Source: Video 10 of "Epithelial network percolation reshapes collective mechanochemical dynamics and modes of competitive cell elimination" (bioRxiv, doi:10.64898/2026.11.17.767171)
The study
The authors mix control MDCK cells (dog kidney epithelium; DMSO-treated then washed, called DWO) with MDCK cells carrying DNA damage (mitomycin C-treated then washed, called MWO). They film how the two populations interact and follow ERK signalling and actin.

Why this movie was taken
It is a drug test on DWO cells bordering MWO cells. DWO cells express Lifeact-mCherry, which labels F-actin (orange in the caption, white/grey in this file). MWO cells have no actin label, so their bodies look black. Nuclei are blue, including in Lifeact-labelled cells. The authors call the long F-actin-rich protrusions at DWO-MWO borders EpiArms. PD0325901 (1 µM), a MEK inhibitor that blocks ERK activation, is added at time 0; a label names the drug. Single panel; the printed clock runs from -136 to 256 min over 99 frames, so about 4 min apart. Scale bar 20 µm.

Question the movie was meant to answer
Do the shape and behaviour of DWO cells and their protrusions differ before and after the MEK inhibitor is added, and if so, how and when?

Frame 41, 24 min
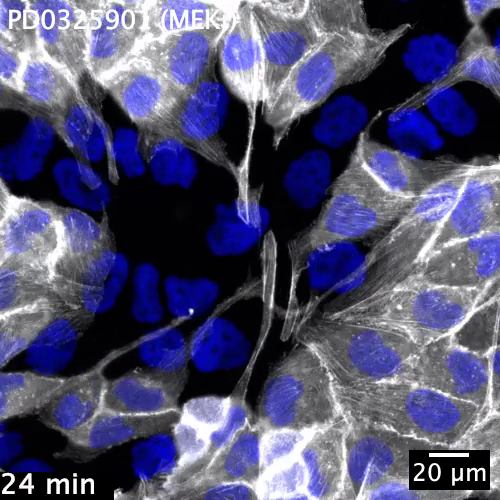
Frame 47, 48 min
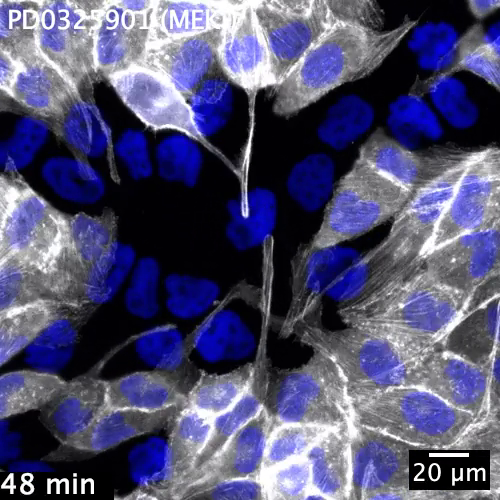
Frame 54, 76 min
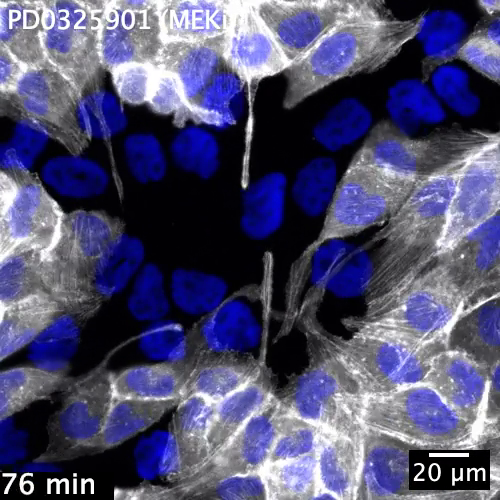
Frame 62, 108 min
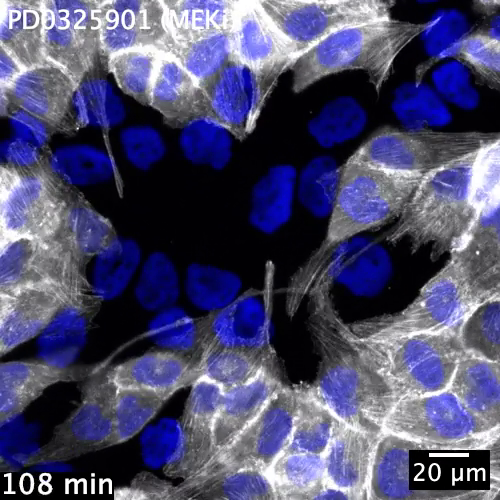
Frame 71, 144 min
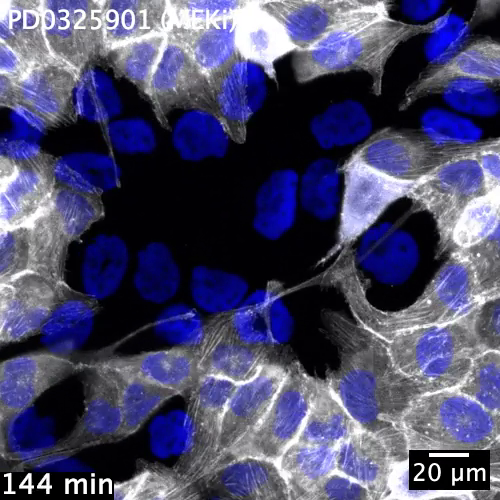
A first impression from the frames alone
After MEK inhibition, the border shifts from balanced sheet/arm turnover to net retraction, unevenly and with a lag. Before the drug, sheets and arms come and go in near balance. Afterwards links part (by about 4 and 32 min), the upper EpiArm withdraws (mostly 80-96 min), the central arm shortens and long stretches of edge become smooth and concave. DWO coverage measured earlier falls from about 66% at 8 min to 56% at 176 min, because new coverage drops more than loss does. F-actin bundles and ruffling remain, so the failure looks like renewal or anchorage of arms rather than actin assembly. Inference: ERK may supply the replacement protrusions and adhesion turnover that keep arms attached. Mitoses and baseline losses are confounders, and the first broken strand was already thinning before time 0.

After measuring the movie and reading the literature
MEK inhibitor slows edge gain; EpiArms shorten
After the ERK-blocking drug, labelled healthy cells in this one field gained ground on damaged neighbours more slowly and their long arms shortened, but a switch from balance to net retraction is not shown, and the paper already plots the arm loss, including from this same field.

Healthy MDCK cells (DWO) send long actin-rich arms under DNA-damaged neighbours. The first reader proposed that MEK inhibition turns a balanced border into a retracting one, because arms are no longer renewed or anchored.

The headline does not survive its own test. Net change was already negative in 7 of 11 pre-drug blocks; the balance came from bursts of spreading at the start and just before drug addition. Pre and post net change do not differ clearly (p = 0.20). Anchorage cannot be tested without an adhesion marker, and no vehicle or replicate MEK movie is available.

What holds, in one field, is slower turnover, mainly slower gain. Ground gained per 12 min falls from 4.3% to 2.6% of the field, ground lost from 4.1% to 3.4%. All 14 post-drug gain blocks to 180 min lie below all 11 pre-drug blocks, with a change point 4-16 min after drug, and gain falls in 7 of 9 tiles. The ratio, 0.60, is lower than any of 14 placebo splits of an untreated movie (0.72-1.21). Masking dividing cells keeps the mean fall, but in the wider masks 8-10 of 14 post blocks overlap the pre range.

Coverage falls from 64.7% to 54.4% by 168 min and then partly recovers. An untreated field loses as much, so coverage alone is not drug-specific. The upper arm withdraws at about 60-100 min, but its owner rounds for division by about 132 min. The central arm shortens partly because the sheet at its base advances. One thin arm persists, and new arms extend about 20 µm in drug. Thin-protrusion area halves, while total border length barely changes.

My best reading is that MEK/ERK block lowers protrusive gain so that losses are under-replaced, about 60% likely as a drug effect here. Cause and mechanism are inferred. The opposite gain changes after TPA and EGF are single fields.

The source paper already says that MEK inhibition suppresses extension and maintenance of EpiArms. Fig. 5H shows this same field, and Figs. 5I and S5C plot 18 arms with the lag, unevenness and occasional regrowth. Published MEK/RSK inhibition lowers both protrusion and retraction speed in Cos7 cells, close to what is measured here. Only the field-level gain/loss split is left, from one field. A vehicle-treated field with the same drop in gain at the medium change would refute it.

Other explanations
These can act together, so probabilities do not sum to 1.
1. Mitosis and normal extension-retraction cycles as main cause of the coverage and arm changes (about 35%). For: the owner of the clearest arm rounds within about 30 min of withdrawal, the right-hand pair rounds at 144 min, daughters respread; EpiArms cycle; net loss preceded the drug. Against: mean gain still falls about 35-40% in all three mitosis masks.
2. Imaging or handling (about 15%). For: sharpness falls about 25%, no vehicle, bright rounded material from about 220 min. Against: stable mask intensity, thresholds agree.
3. Drug acting on MWO cells (about 15%). For: ERK falls in MWO too. Not testable here, MWO bodies are unlabelled.
4. Anchorage loss alone (about 10%). For: arm tips retreat as thin strands. Against: gain, not loss, carries the larger change; no adhesion marker.

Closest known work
Nearest: the source preprint (opened): same drug, arms, field and conclusion; it lacks only the coverage turnover.
PMC6635457 (passages read): MEK and RSK inhibitors cut both protrusion and retraction velocity about 50% in Cos7, with a small effect on persistence; both slowed MDCK migration. Same: edge turnover falls in both directions, as here (gain x0.60, loss x0.80). Differs: single cells, seconds to minutes, no damaged neighbours.
PMC9573968 (passages read): review, ERK drives actin polymerisation and adhesion turnover for edge protrusion; same mechanism as the first reader infers, no EpiArms.
PMC7614879 (search result only, not opened): Ras-ERK alters mitotic rounding and respreading.
Left as new: only a field-level gain/loss number from one field.

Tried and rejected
Switch from balance to net retraction: not supported (net p = 0.20; 7 of 11 pre blocks already negative). Whole-border smoothing: not supported, border length falls about 8% and late. Coverage fall as drug-specific: rejected. 'Withdrawal mostly 80-96 min': corrected to about 60-100. Drift as cause: rejected. Bleaching or threshold: rejected. Slow pre-drug decline in gain: rejected. Spreading burst as the whole cause of the gain drop: rejected, but it accounts for the apparent pre-drug balance. Searches found no other EpiArm paper.

